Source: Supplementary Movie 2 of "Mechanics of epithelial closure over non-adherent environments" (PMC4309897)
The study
The authors make circular gaps of defined size in cultured sheets of HaCaT cells (human keratinocytes) and study how the cells around a gap behave when its floor either permits or prevents cell adhesion, and what forces are involved.

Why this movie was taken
It is the control with an adhesive gap, for comparison with gaps whose floor is blocked with a non-adhesive polymer (Pluronics). A micropillar stencil kept a 100 µm diameter circle free of cells and was then removed, leaving a cell-free area on which cells can adhere. Untreated HaCaT cells, phase contrast, one field, no fluorescent marker; grey levels and bright outlines are optical contrast only. The round empty area near the centre of the first frame is the gap. The printed clock runs from 00:00 to 06:00 hrs over 73 frames, so about 5 min per frame (calculated, not stated). Scale bar 50 µm.

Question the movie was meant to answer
What do the cells at the edge of an adhesive gap and in the surrounding sheet do after the stencil is removed, does the gap change in size or shape, and over what time?

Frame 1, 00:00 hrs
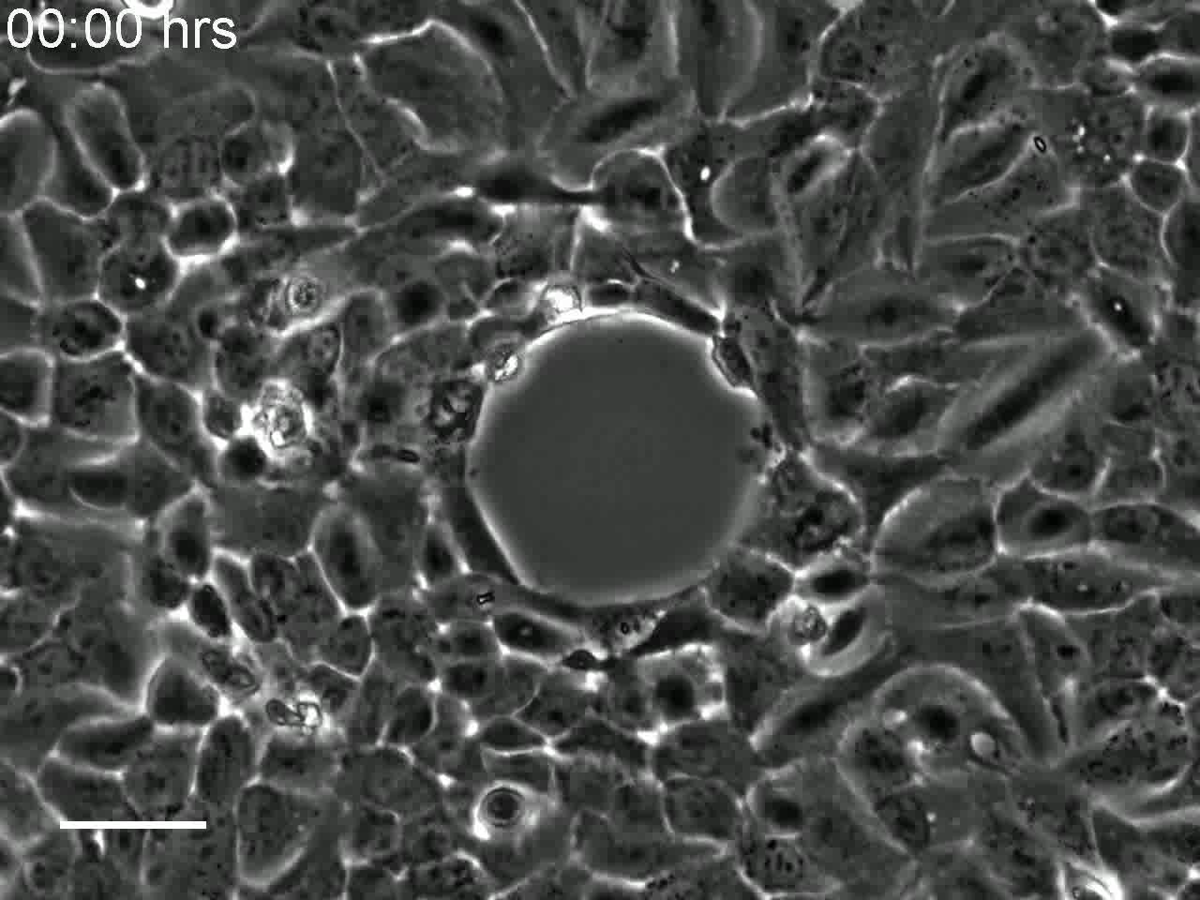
HaCaT keratinocytes form a cohesive epithelial sheet, each cell gripping its neighbours through cadherin junctions and the floor through integrin adhesions. From work in other epithelia, such a sheet can close a hole in two ways. Edge cells may crawl in on actin-driven lamellipodia that need a floor to pull on, or they may tighten a shared actomyosin cable that runs from cell to cell around the rim like a purse string. Because this floor accepts adhesion, both routes are open here, and this control shows what the sheet does when crawling is allowed.

At this moment the sheet still carries the pillar's imprint. The gap is nearly circular, about 100 µm across by the scale bar, and its floor is empty. The margin is smooth, with no clear lamellipodia spreading inward, so crawling has not visibly begun. Several edge cells lie stretched along the rim, probably because they grew against the pillar wall; tension along the edge could also align them, and phase contrast cannot show whether a cable exists. Behind them the sheet is confluent but uneven, with small, tightly packed cells beside broad or elongated ones. A few bright, rounded bodies at the rim may be dying or damaged cells, perhaps injured when the stencil was lifted.

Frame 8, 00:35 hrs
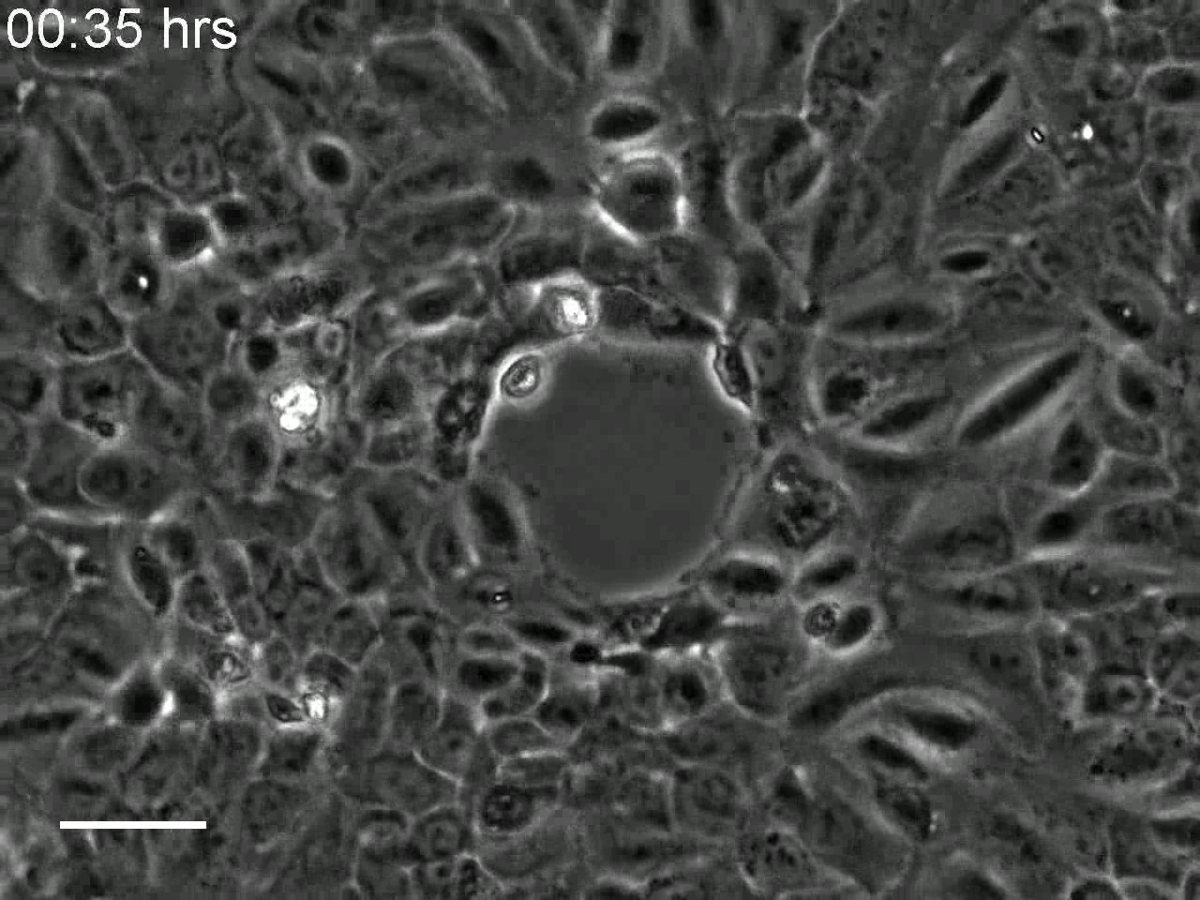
The edge cells have begun to crawl onto the open floor, and the gap is shrinking. The rim crept only 2–3 µm in the first 10 minutes; by 20 minutes it was clearly edging inward, and the bare floor is now roughly 80 µm across. The top-centre edge has come furthest, sending out a faint, thin sheet more than 10 µm deep. The lower-left edge cell, at first a narrow strip along the rim, has broadened toward the gap behind a thin, flat margin, and a similar thin margin has appeared at the lower right. The rim's bright halo fades there, as expected when a thick edge flattens. These margins are probably lamellipodia, pushed out by actin polymerization and anchored by new integrin adhesions.

Advance is uneven: the rim lags beside the rounded bodies at the upper left and upper right, making the circle slightly angular. Independently spreading cells would explain this better than an evenly tightening cable, which in other epithelia rounds and smooths the edge (PMC4510701), though a cable could still contribute.

Far behind the edge, the sheet is also dividing. A bright-edged cell at the upper left and a triangular one at the lower left each become two bodies at about 00:25, and another cell behind the top edge is pulling in its borders. Cell borders across the sheet have dimmed, perhaps because cells are flattening, but focus drift could do the same.

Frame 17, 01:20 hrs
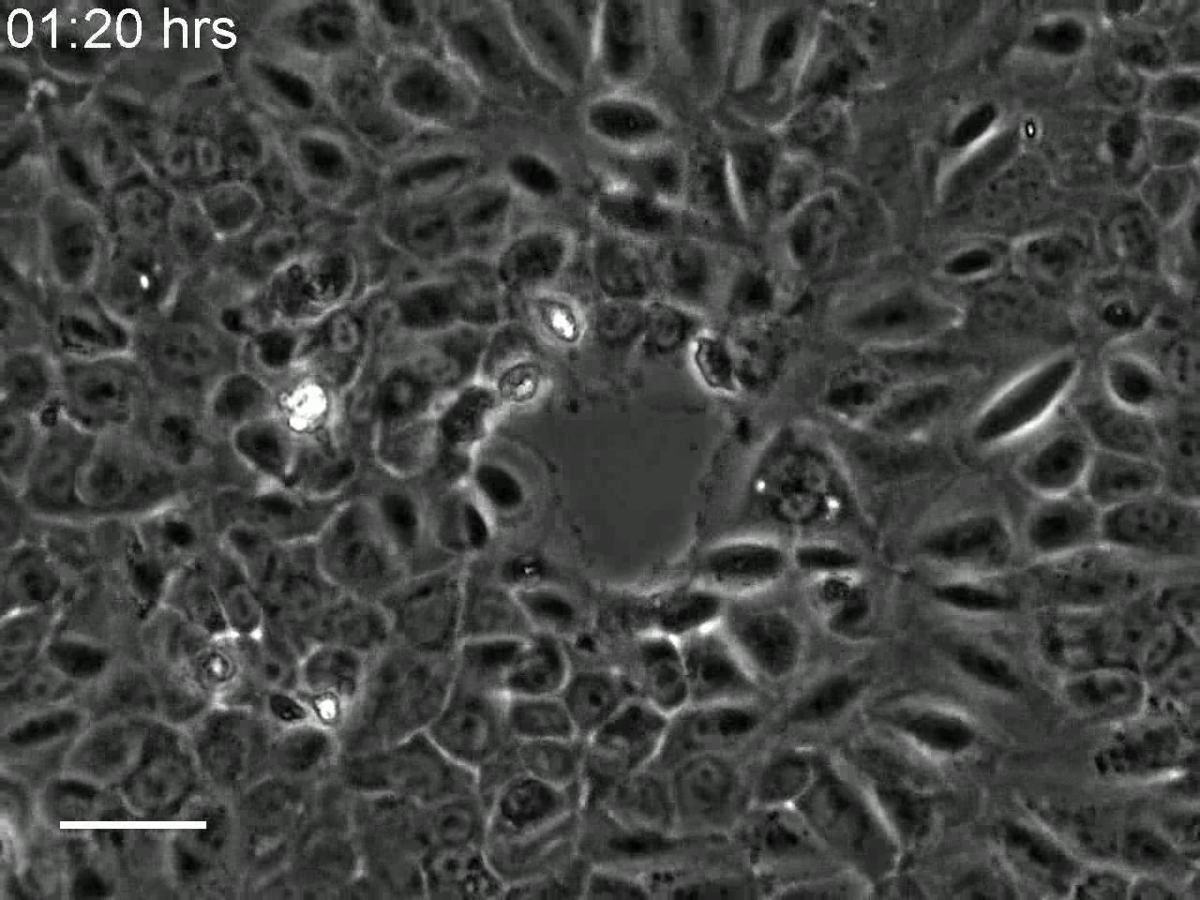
The edge cells are closing the gap by spreading over its floor, with bare floor now about 60 µm across, down from about 80 µm. The left edge cell shows this best: a broad, thin fan has spread ahead of its thicker body, which has stayed close to the rim. The large vacuole-rich cell on the right has also extended a flat sheet. These thin fronts fit lamellipodia pulling on fresh integrin adhesions. The sides keep different timetables. The top centre moved early, its thin sheet reaching roughly 20–25 µm past the original rim by about 00:50–01:00, and has since slowed, while the bottom rim advanced only about 5 µm. This leaves an angular, roughly shield-shaped gap and further favours local crawling over even cable tightening, without excluding a cable.

A few cells behind the top edge, one keratinocyte rounded up, became two bright bodies by 01:00, bubbled, then flattened by 01:20. This is most likely mitosis, with daughters respreading, so the sheet stays proliferative while its edge moves.

Cell borders are only marginally sharper than at 00:35, so neither cell flattening nor focus drift can yet be singled out for their dimming.

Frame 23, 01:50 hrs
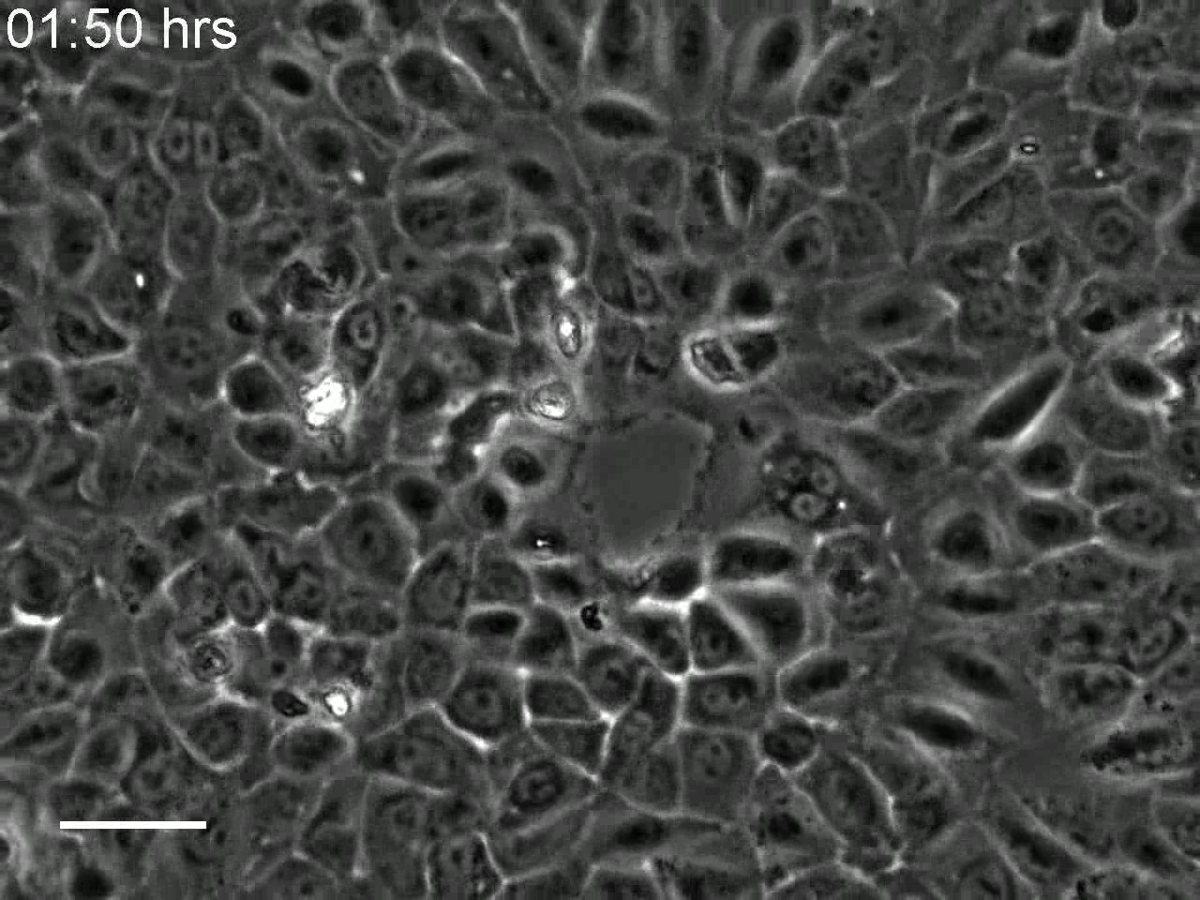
The sheet is now moving in behind its crawling edge, and bare floor is down to about 40–50 µm across. The left side leads, its thin front advancing roughly 13 µm in 30 minutes while the other sides gain less. The left edge cell's thick body, which had lagged near the rim, now follows its fan inward. A bright rounded body several cells behind it also drifts about 7 µm gapward, so front-cell traction is probably reaching followers through cell–cell junctions, although crowding or the followers' own crawling could add to this.

On the right, by contrast, the vacuole-rich cell extends its thin sheet without bringing its body forward. The bottom edge, nearly stalled before, now moves in together with the rows behind it, which shift about 8 µm toward the gap. It shows no broad fan: its front is a diffuse bright band, and the brightest line lies behind the small edge cell, at its border with followers, so brightness alone says little about whether this side crawls. Neighbours may be pulling it along, or an unseen actin cable may contribute there. The gap stays angular, so advance is still set locally rather than by an evenly tightening ring.

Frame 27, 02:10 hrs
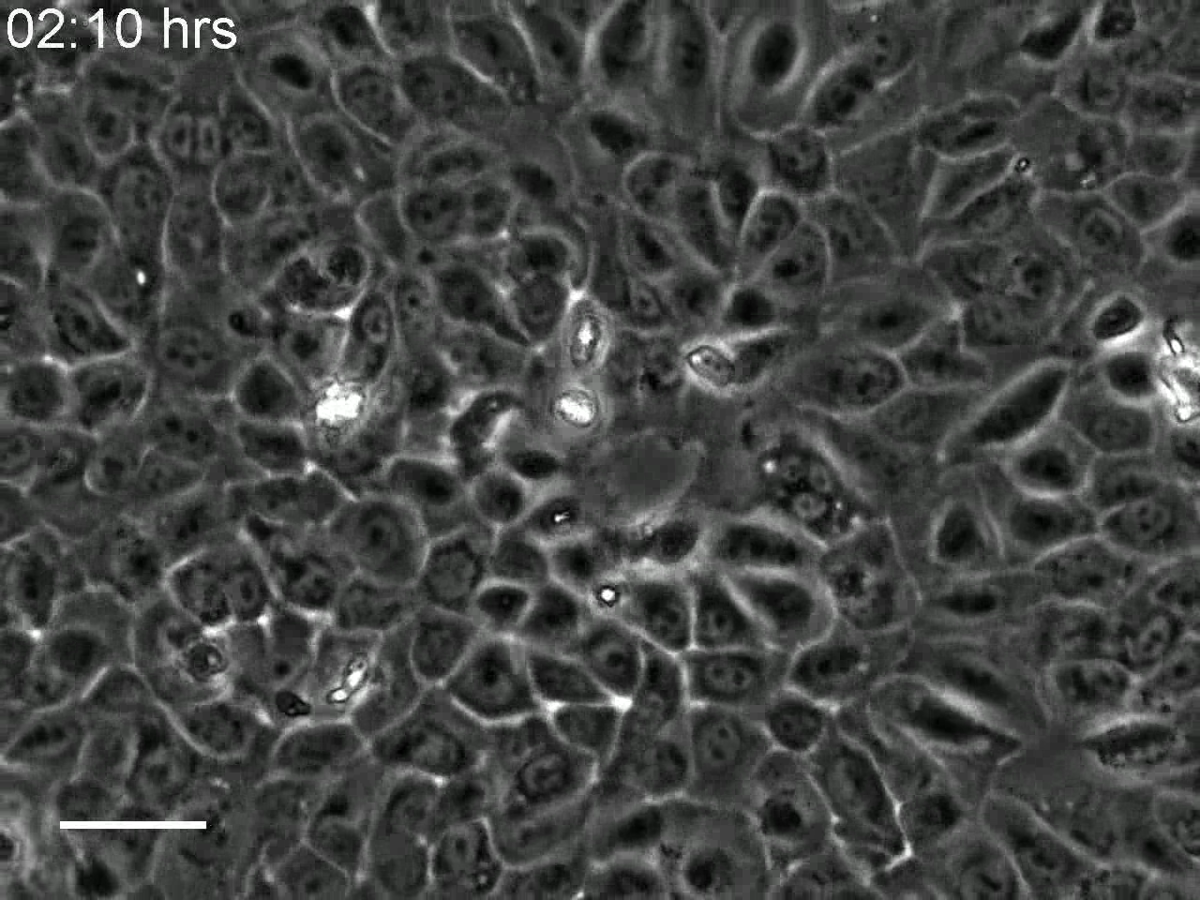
The bottom side of the sheet, slow until now, has taken over closure, and bare floor is down to roughly 35 by 25 µm. The lower margins advanced about 15 µm in 20 minutes, against about 7 µm at the top, so the gap flattened more than it narrowed. The small bottom edge cell moved inward about 13 µm, outrunning the row behind.

The lower-left cell carrying a bright granule also moved about 12 µm gapward, while the left edge cell's body narrowed and lengthened toward the gap, as if stretched by its front, though neighbours may also squeeze it. The vacuole-rich cell still moves little. The lower-right margin now curves smoothly, which could reflect cable tension, but thin fronts and unequal advance still favour crawling.

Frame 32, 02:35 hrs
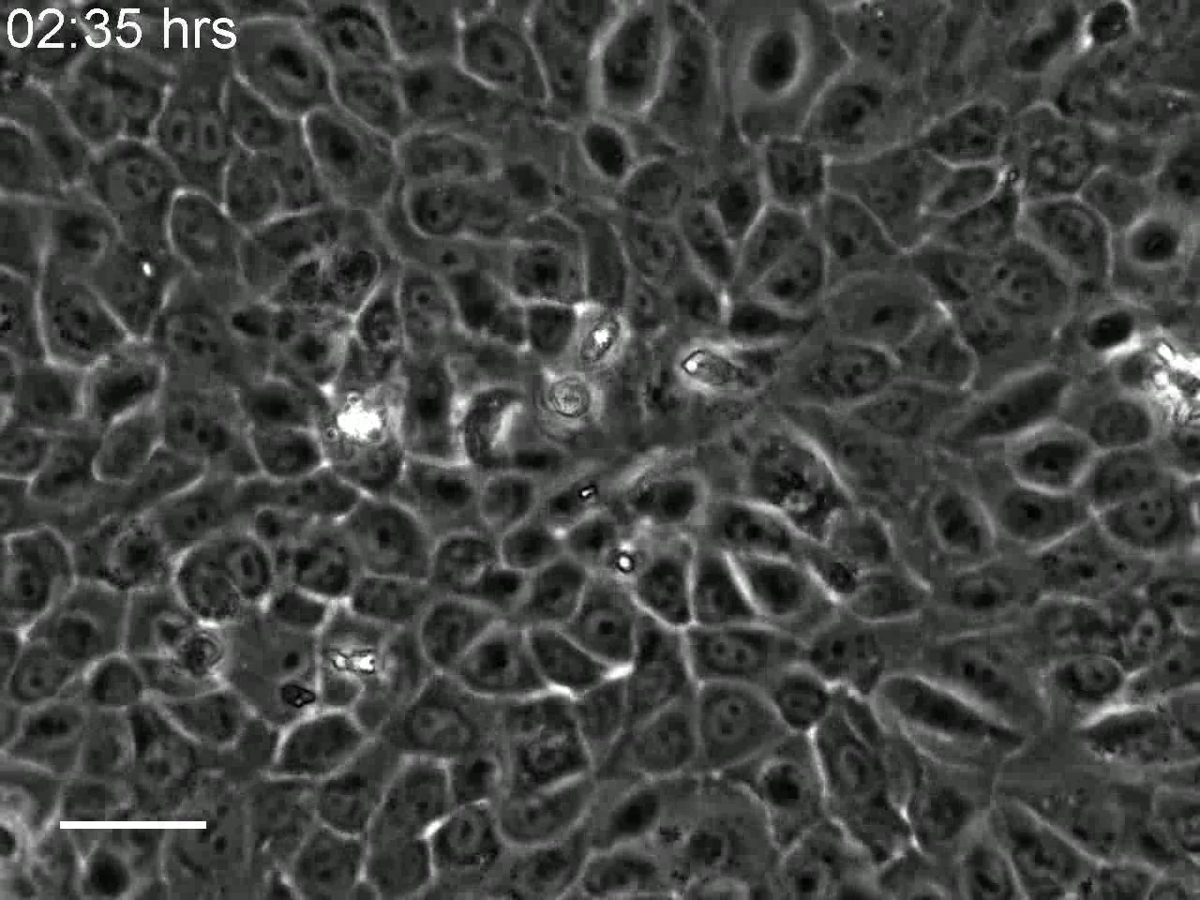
The sheet has closed the gap: its crawling margins met, leaving no resolvable bare floor by about 02:25. At 02:20 a crescent roughly 25 by 10 µm remained; five minutes later an oblique bright streak marked the meeting line and persisted, as if thin fronts had ruffled or overlapped there. Lamellipodia usually retract on contact as cadherin junctions form, but phase contrast cannot show whether this seam is mechanically joined.

The bottom cells again supplied much of the final push. The small bottom edge cell's body moved about 14 µm gapward, largely bringing itself in behind its front, and is still advancing at 02:35, though more slowly. The bright-granule cell also kept moving, and rows further back came in about 7 µm, so body translocation outlasted closure. Closing to a slit rather than a shrinking round hole favours crawling, although a late cable contribution remains possible.

One rounded body at the upper left brightened from about 01:55, then dimmed again by 02:30 with its outline intact. A tilt or change of height would explain this as well as membrane failure in a dying cell.

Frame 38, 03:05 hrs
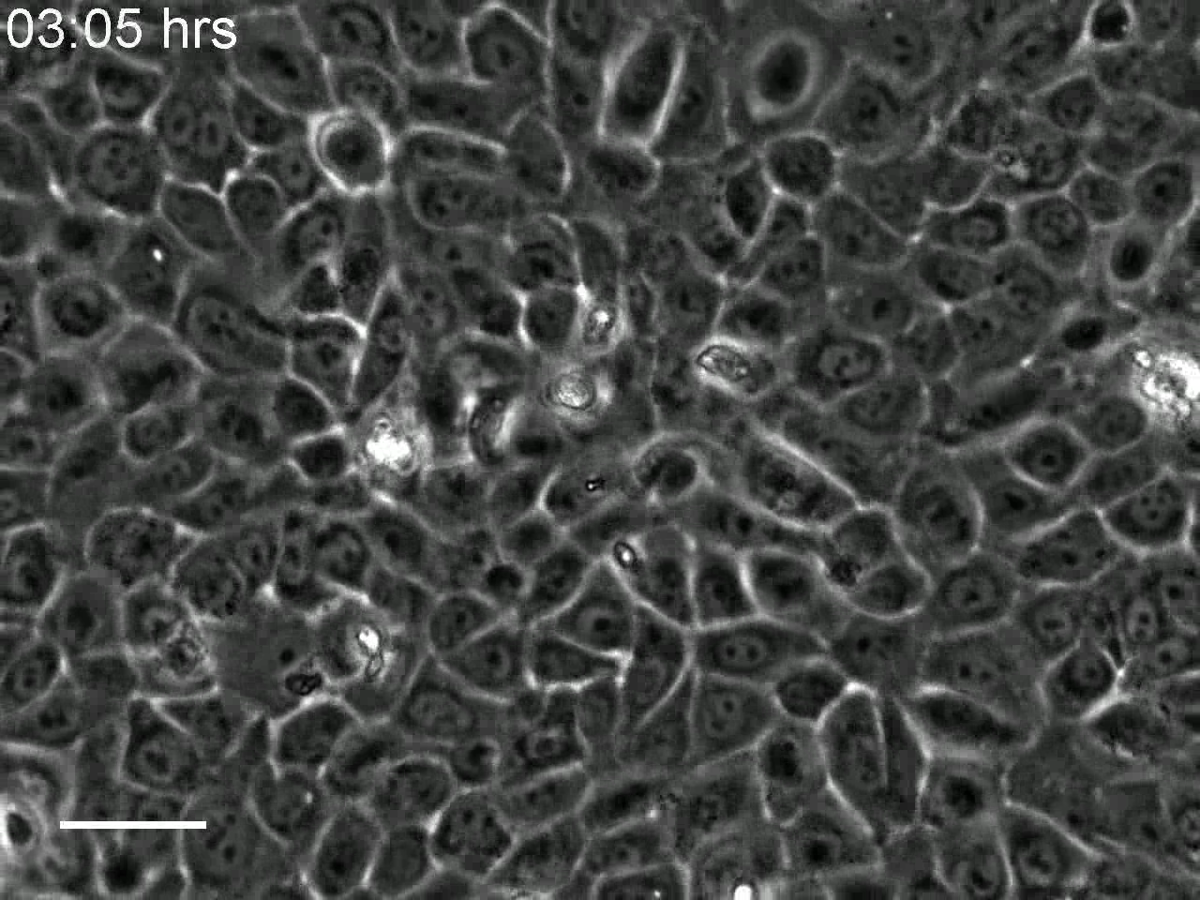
The gap stays closed and the sheet is settling around it: the rows below the site and the bright-granule cell each move only about 3 µm in 30 minutes. Movement has not ended everywhere. The small bottom edge cell carries on for another 9 µm or so, its body now lying on ground that was bare floor. Left of the former gap, a bright rounded body drifts about 14 µm, some 11 µm of it toward the closed site, and a neighbouring keratinocyte moves about 9 µm the same way. Followers are probably still relaxing into space freed by the front cells, whether pulled through junctions, crawling themselves or pushed by crowding.

Around the closure, the oblique seam streak gives way to clearer cell outlines, and the vacuole-rich cell, once broadly spread, draws its thin sheet in and becomes a bright-bordered lens roughly 45 by 20–25 µm. Its neighbours are probably packing against it as thin margins retract, consistent with new junctions but not proof of them.

Well behind the upper-left edge, a polygonal keratinocyte brightens at its border from about 02:55 and is round by 03:05, probably entering mitosis; its daughters would confirm it, whereas blebbing or expulsion would suggest death.

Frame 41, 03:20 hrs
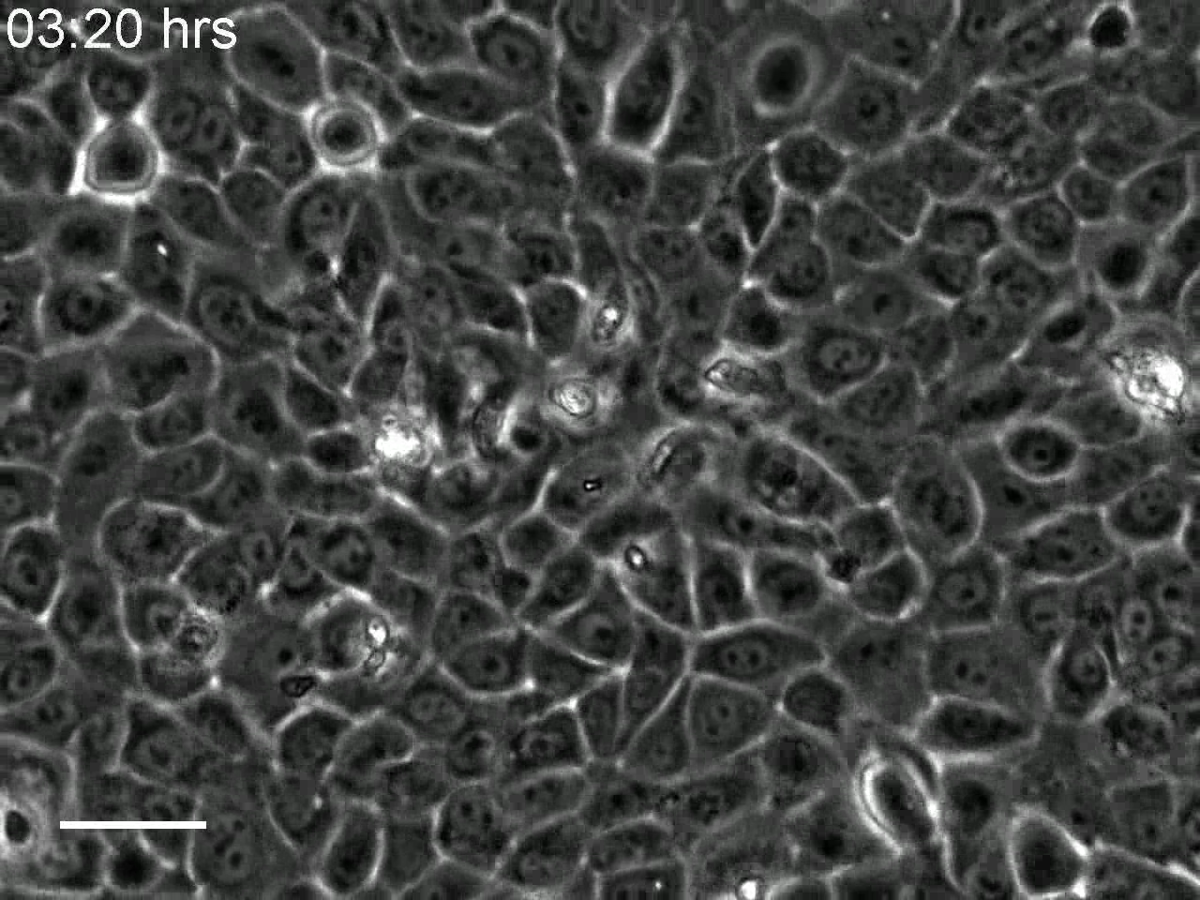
The closed site is holding while cell rounding becomes the main activity in the surrounding sheet. The bright-granule cell is essentially still, the small bottom edge cell slows to about 3 µm in 15 minutes, and the rounded body left of the former gap moves about as far, roughly half its earlier pace. The vacuole-rich cell keeps its lens shape and sharp borders, so its packing between neighbours lasts.

The rounded keratinocyte behind the upper-left edge stays compact, without blebs or a cleavage furrow, which fits prophase or metaphase better than apoptosis. A neighbour to its left brightens at its border by 03:10 and rounds up by 03:20. Farther off at the lower right, another cell contracts into a bright oval, and a second cell beyond it gains bright edges from 03:15. These are probably mitotic entries, in which cortical tension rises and adhesions loosen, but no daughters are visible yet.

Between the upper-left rounded cell and the former gap, a small triangular, granular area steadily shrinks to a dark spot. It has lain beside a second granular mass since the first hour, so it may be part of one damaged cell rather than a separate one. It may be squeezed, overlapped or being extruded; a side view would be needed to tell.

